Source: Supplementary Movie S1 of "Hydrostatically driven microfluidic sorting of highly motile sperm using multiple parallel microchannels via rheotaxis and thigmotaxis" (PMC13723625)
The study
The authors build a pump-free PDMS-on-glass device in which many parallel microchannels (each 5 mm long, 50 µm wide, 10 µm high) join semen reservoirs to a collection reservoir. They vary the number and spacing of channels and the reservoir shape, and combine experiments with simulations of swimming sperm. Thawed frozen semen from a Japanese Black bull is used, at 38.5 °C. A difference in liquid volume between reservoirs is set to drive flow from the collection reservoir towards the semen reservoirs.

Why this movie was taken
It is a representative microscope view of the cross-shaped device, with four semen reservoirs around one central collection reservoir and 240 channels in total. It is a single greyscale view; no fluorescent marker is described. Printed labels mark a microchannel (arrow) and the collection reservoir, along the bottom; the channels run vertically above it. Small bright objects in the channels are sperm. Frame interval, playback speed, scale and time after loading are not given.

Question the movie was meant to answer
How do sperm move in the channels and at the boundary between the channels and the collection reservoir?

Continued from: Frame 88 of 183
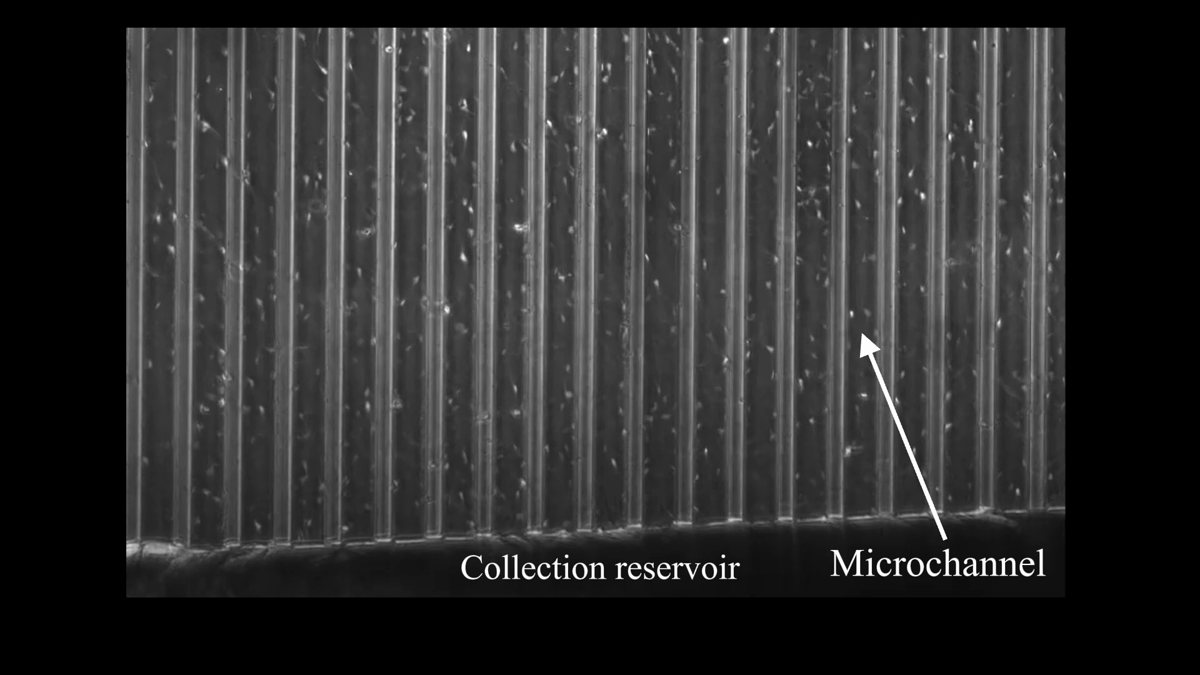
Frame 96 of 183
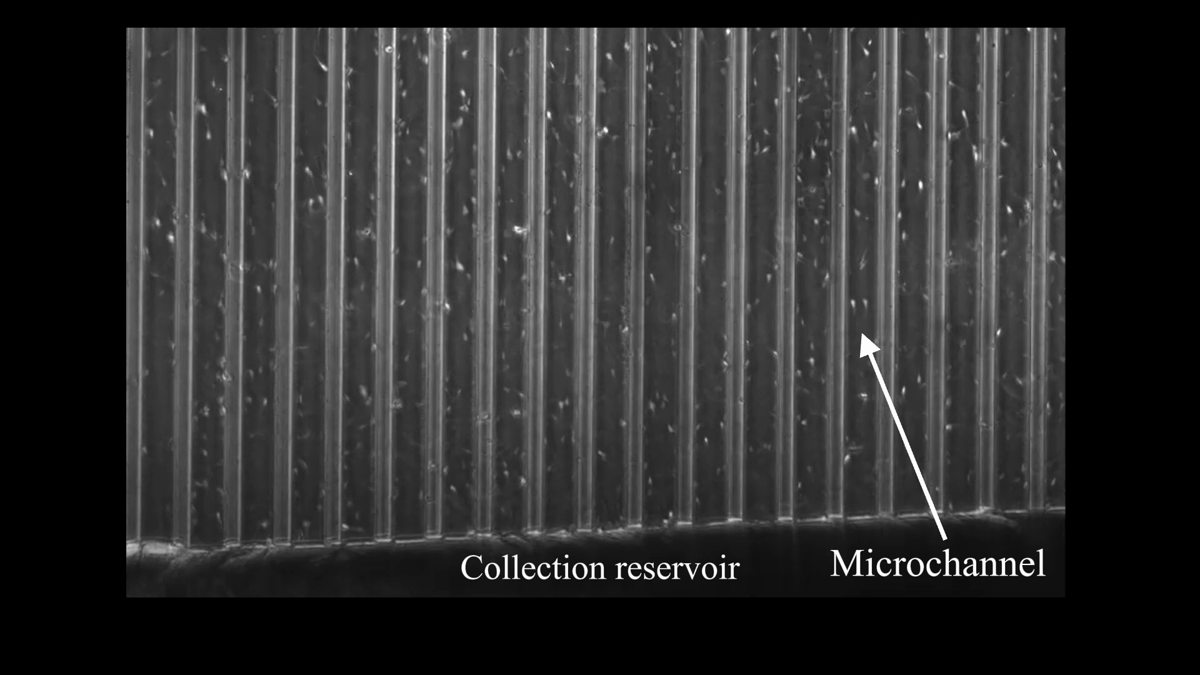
Sperm swim past objects in the channels that might have been expected to catch them. Towards the far side of the array from the arrow, two bright sperm-sized bodies come level with the faint ring-like body. One has crossed its position while retreating from the collection reservoir, the other has come from nearby, and the ring itself does not change, so overlap is more likely than sticking.

A central channel shows the other end of the journey. A bright wall-side sperm, near the mouth at the start, reaches its corner and disappears against the bright edge. It has probably left for the reservoir, where cells cannot be seen.

In the arrowed channel, a pair of sperm side by side retreats by a little over a head length, each with a tail trailing towards the reservoir, so they swim away head first. The wall-side cell parked beside the clump's channel begins to move again. The central clump shifts slightly towards the reservoir.

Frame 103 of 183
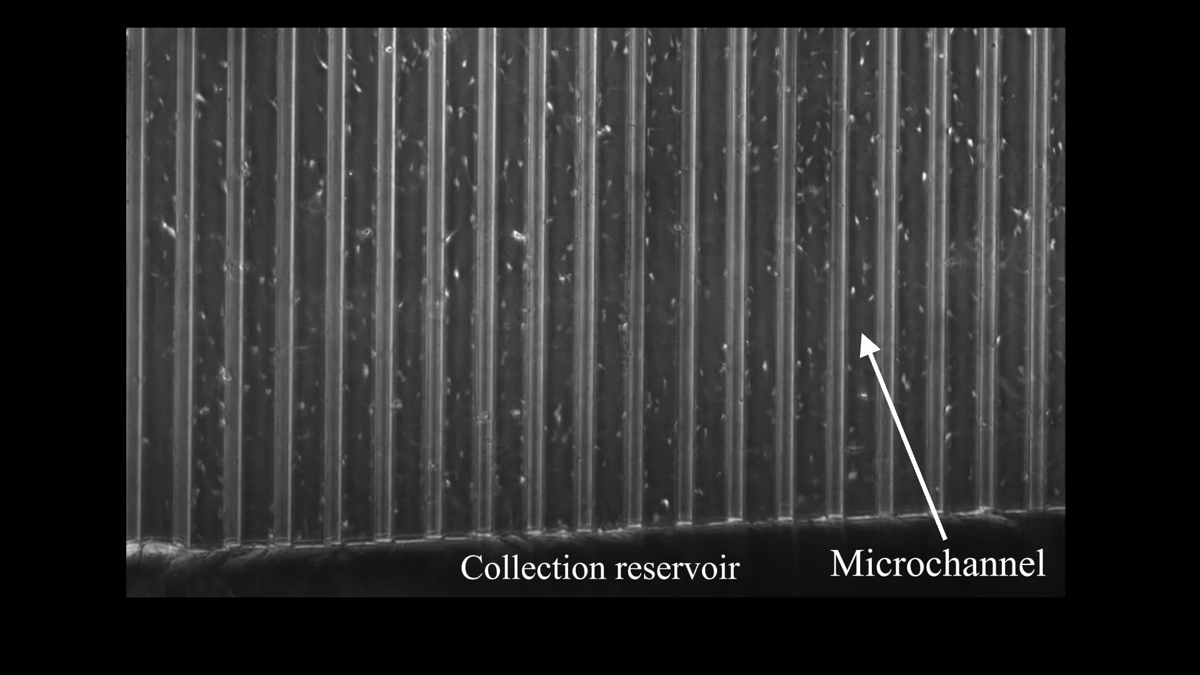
New sperm are entering channels from their reservoir ends. In a central channel, two bright cells lie just inside the mouth, and the brighter moves inward with its tail pointing back at the edge it came from. Two channels away, another cell emerges at the mouth edge and starts inward. They may be returning from the collection reservoir, or have turned at the edge, but they are swimming away from it head first.

The pair in the arrowed channel is drawing apart: one retreats by well over a head length, while its partner changes angle and gains less. Different beating or brief contact with the glass could explain this.

Two channels beyond the next one, bright cells overlap in a star-shaped group, probably swimmers crossing or held briefly together.

The central clump turns oblique and shifts most of a head length towards the reservoir, opposite to its earlier creep; I should not have taken that creep as a hint of flow direction.

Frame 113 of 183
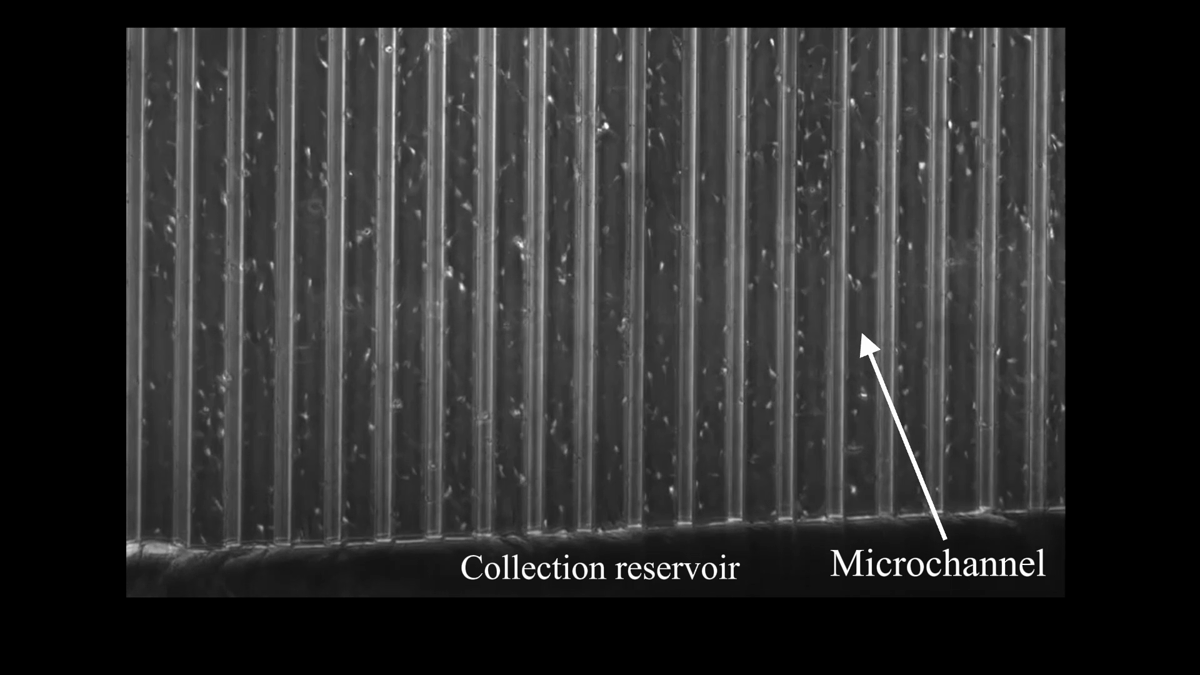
Two sperm pass each other in opposite directions in the channel next to the central clump, a bright and easily followed case of what happens throughout the array. The mid-channel cell advances towards the collection reservoir by one and a half head lengths or slightly more. The wall-side cell, which had been parked earlier, retreats by two and a half or slightly more. Pressure-driven flow in a straight channel should run one way, so drift alone cannot explain both paths. Keeping to a wall does not guarantee progress upstream.

At the mouths, the bright cell of the central channel continues inward by about two head lengths. Two channels away, the recently emerged cell shows a long tail curving back to the mouth edge, which makes its head-first swimming plain.

Farther from the arrow, a bright sperm moves steadily away from the faint ring-like body and the reservoir, so that site did not hold it.

The central clump turns steeper and travels about a head length towards the reservoir.

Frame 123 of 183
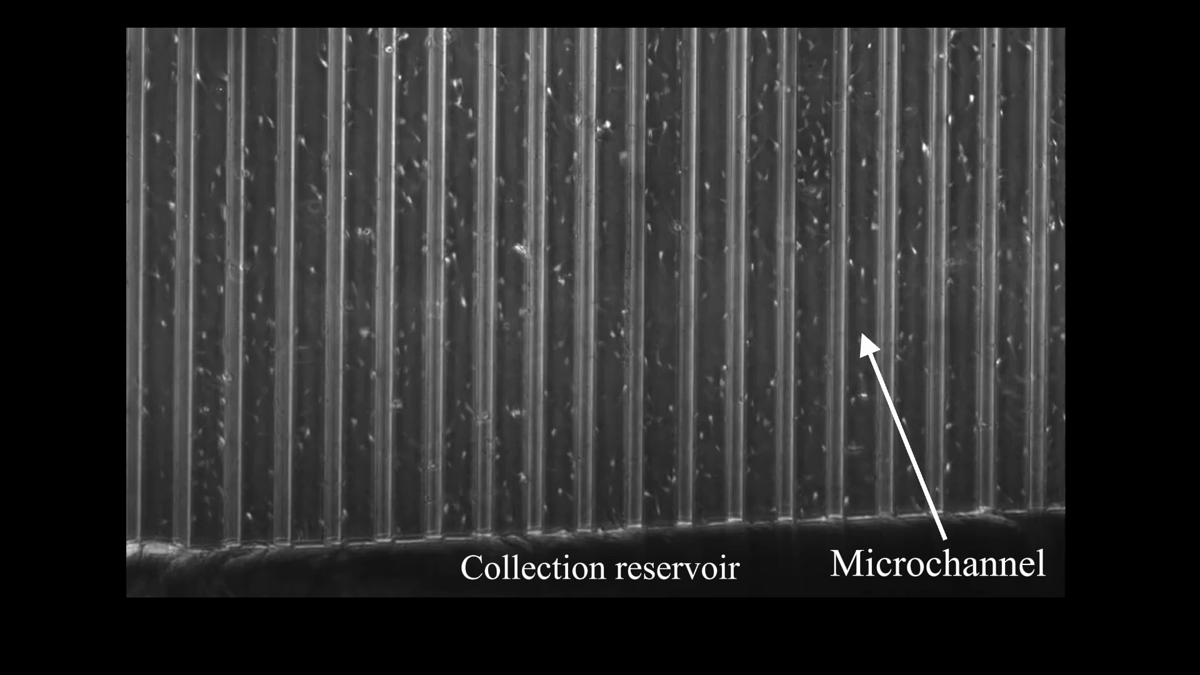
Sperm in the channel beside the central clump continue to separate: the mid-channel cell advances a further two head lengths towards the collection reservoir, while its wall-side neighbour retreats by nearly two. Persistence across two intervals makes brief jostling a poor explanation and fits stable headings of self-propelled cells.

Several channels farther from the arrow, two well-separated sperm in one channel both retreat from the reservoir by about a head length or more at a similar pace. Swimmers facing downstream would do this, and so would drifting cells, but the advancing sperm nearby make strong drift unlikely.

The ring-shaped body stays fixed while a sperm that came from the reservoir side halts against it, beside a smaller body. This looks like a brief snag or pause on an obstacle.

The central clump swings crosswise, then partly back to oblique, and slips a little over half a head length towards the reservoir, so its hold on the wall is not firm.

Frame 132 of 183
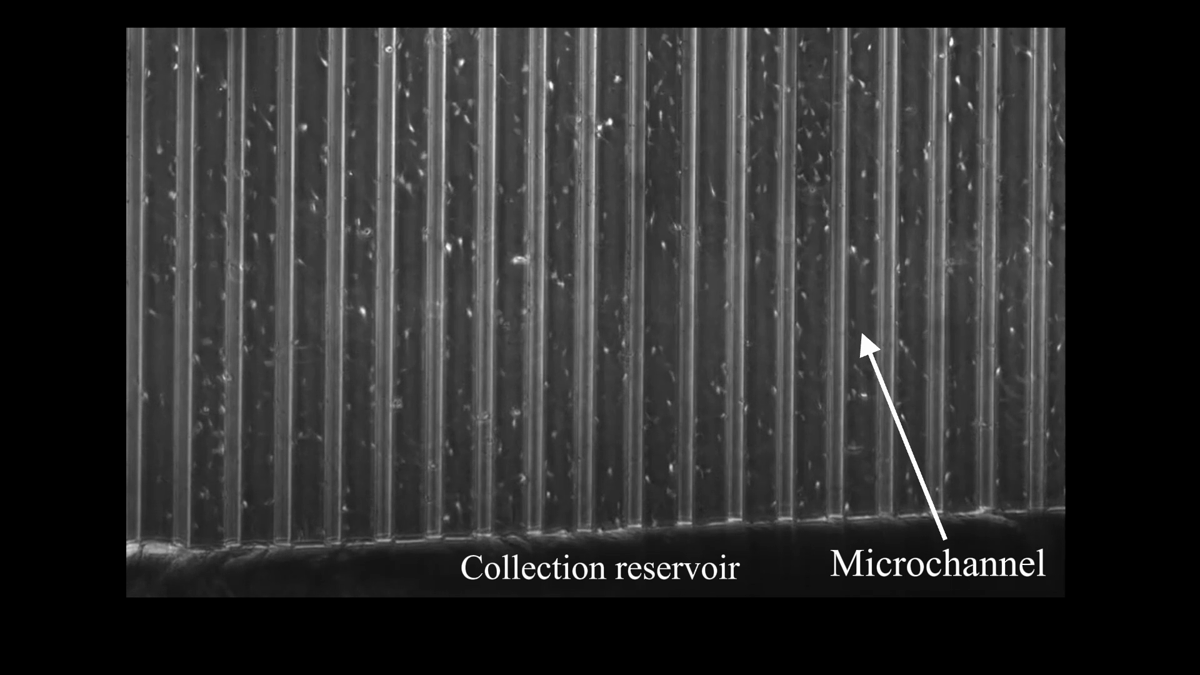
The sperm in the channel beside the central clump keep separating for a third interval, so their opposite headings are a stable trait of each cell over this period. The mid-channel cell advances towards the collection reservoir by about one and a half head lengths, while its wall-side neighbour retreats by a similar amount. A sperm one channel farther from the arrow retreats at a like pace or slightly faster.

The sperm that halted at the ring-shaped body has moved on past it, away from the reservoir, so the ring held it only briefly. The ring itself stays fixed.

The central clump travels about one and a half head lengths towards the reservoir, as fast as a free sperm, while turning from oblique to crosswise. It stays beside the wall but does not remain at one point on it, so it is sliding rather than swinging about an anchor. Live cells pulling together could drive this. If the designed flow is present, the clump is going against it.

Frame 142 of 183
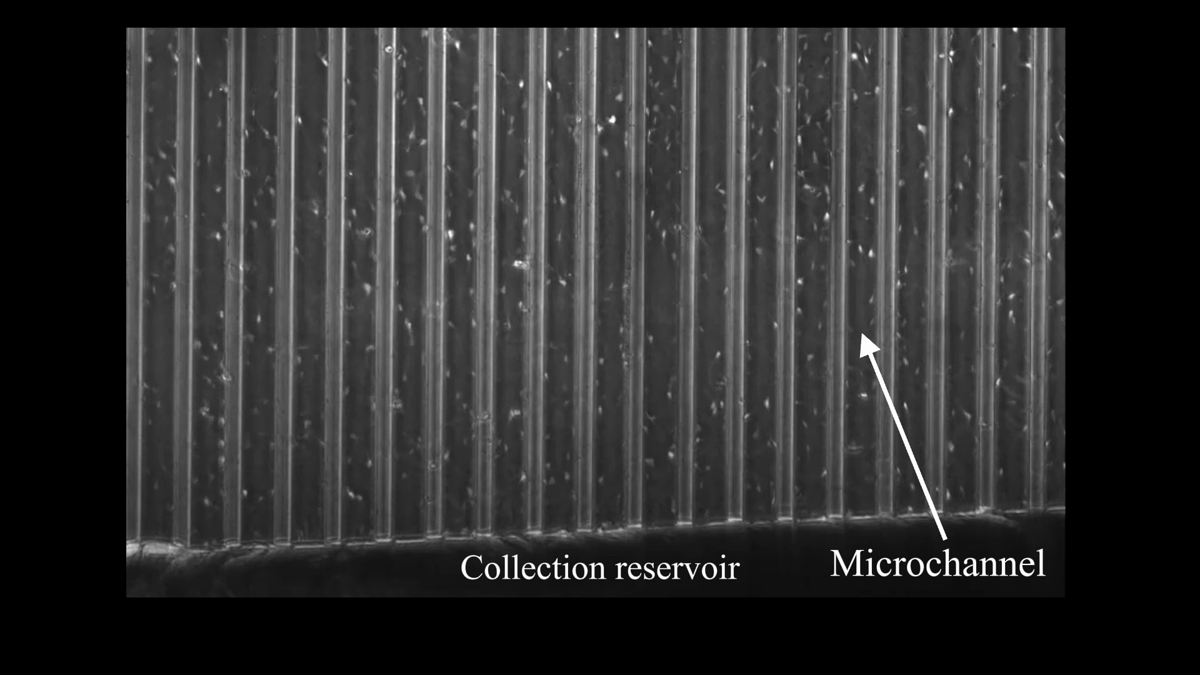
A sperm in the arrowed channel now reaches the collection reservoir end, the outcome the device is built for. It has advanced along one wall without clear reversal, and at the corner of the mouth it dims against the bright edge. In the channel beside the central clump, another bright wall-side cell also reaches the mouth and disappears there, just as a fainter one appears at the same mouth away from that wall. Departure into the reservoir is likely for both, but the dark reservoir shows neither.

In the ring-shaped body's channel, one bright cell retreats fast, by about three head lengths, roughly twice the typical pace. A cell so much faster than its neighbours is probably a vigorous swimmer facing downstream rather than a weak one. In the next channel inward another retreats by only about one.

Beside the clump, the wall-side cell retreats again and its mid-channel counterpart advances further, so their divergence continues. The clump slips a little over half a head length towards the reservoir.

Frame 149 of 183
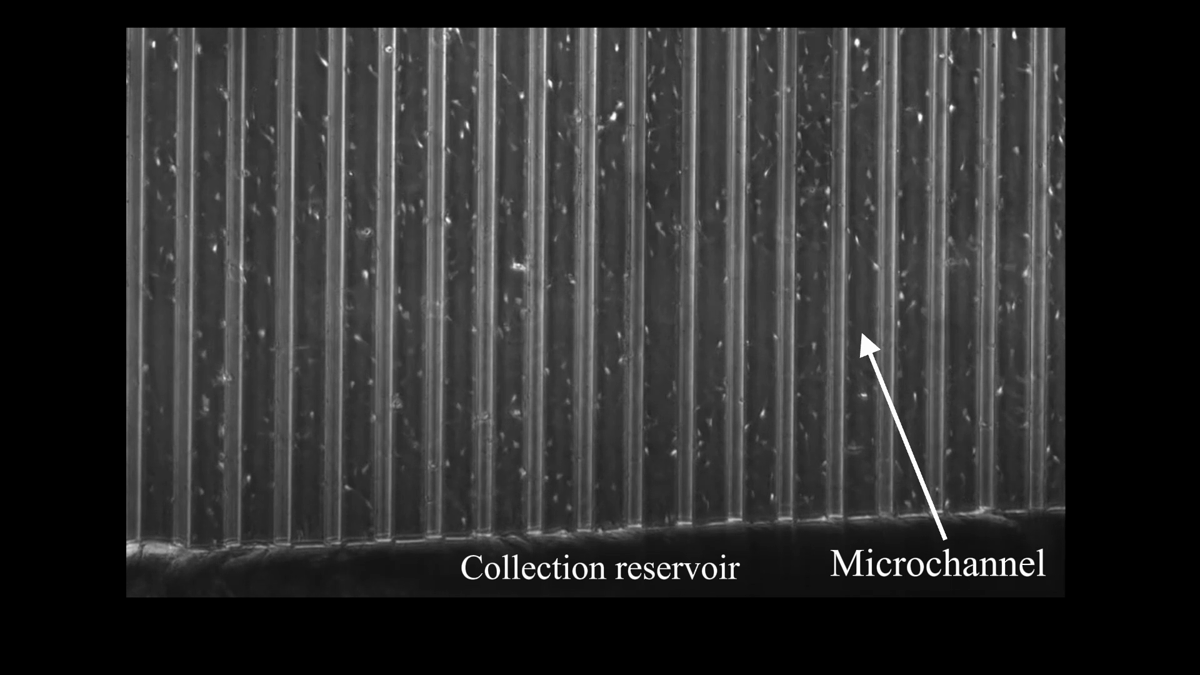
The sperm that reached the mouth in the arrowed channel is gone: its last faint trace fades at the edge early in this interval and nothing comes back from that corner. It has most likely passed into the collection reservoir.

On the side of the array away from the arrow, headings stay opposed. The bright cell in the ring-shaped body's channel retreats by about two head lengths towards that body, still clearly faster than most sperm. In the next channel outward, another cell edges towards the reservoir. Two channels beyond that, a bright cell advances by more than a head length early on, then slows almost to a stop while drifting across the channel. Thrust matching the local flow or brief surface contact could explain the slowing.

Beside the central clump, a bright wall-side sperm retreats by one to two head lengths, again showing that wall position alone does not ensure progress towards the reservoir. The clump barely shifts and the ring-shaped body stays fixed.

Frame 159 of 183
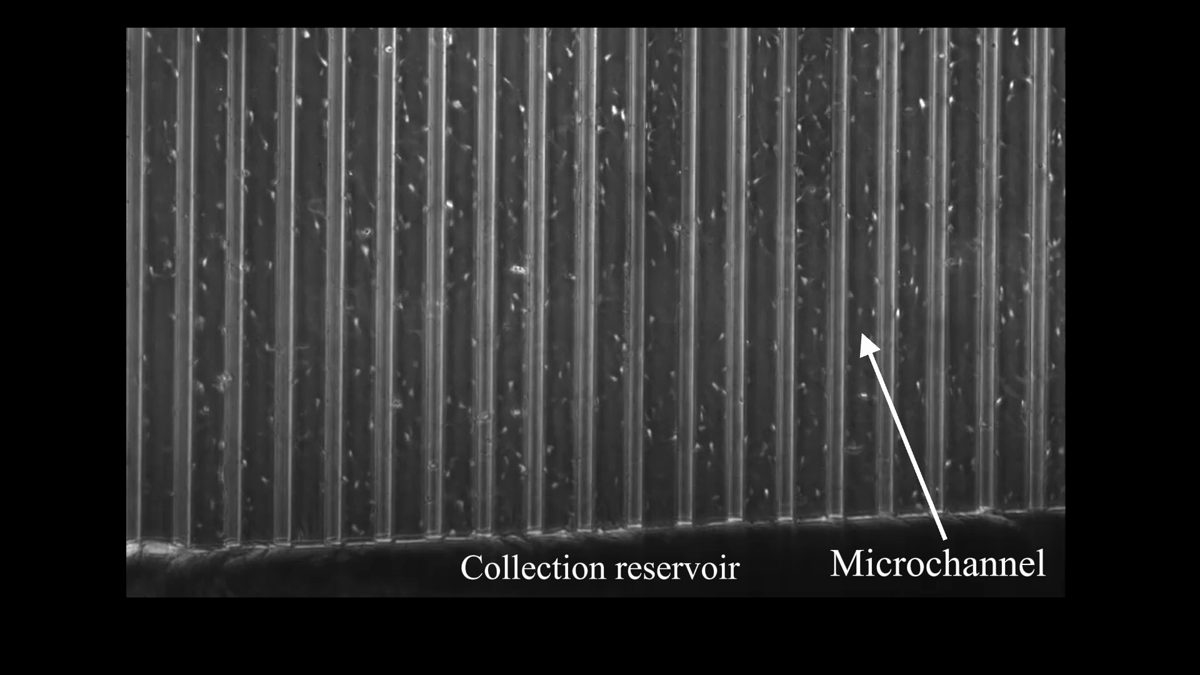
The slowed sperm three channels outward from the ring-shaped body has resumed its advance towards the collection reservoir. It gains one to two head lengths, barely moving along the channel at first and covering most of the distance late on. Meanwhile it keeps shifting sideways away from its wall, so it was not firmly gripped by the surface. A temporary turn across the channel, or a change in beat, explains the pause better.

The bright sperm in the ring-shaped body's channel retreats for a third interval, by about three head lengths, and now lies just beside that body. In several frames it is drawn out into a tail on the reservoir side, so it is swimming head first away from the reservoir. Two channels further inward, a wall-side sperm also retreats, by about two.

The central clump lies crosswise beside the wall and shifts by less than half a head length. It resolves into a row of bright points, probably several sperm heads.

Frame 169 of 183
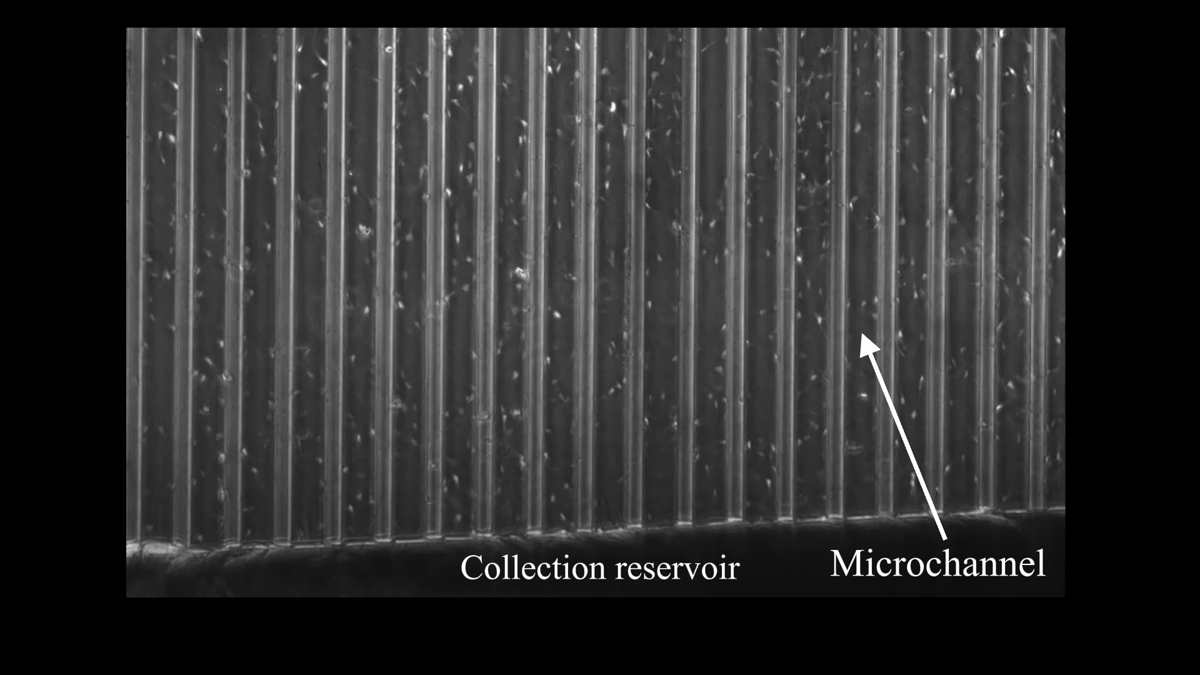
The fast sperm in the ring-shaped body's channel now reaches that body and overlaps it, without an obvious loss of pace on the way. It has moved about three head lengths away from the collection reservoir until the two merge into one irregular bright mass. It could snag there, or slide over or past the body within the channel's shallow depth; capture is not shown.

Nearby, opposed movement persists. The wall-side sperm two channels inward retreats by one to two head lengths. In the next channel, shared with the central clump, a cell near the wall advances by about two. With flow as designed, that one swims upstream while the other faces downstream.

The clump stays crosswise for most of the interval, then late on becomes compact and oblique, shifting less than half a head length towards the reservoir. It is a flexible aggregate resting at the wall, turned by live cells or flow.

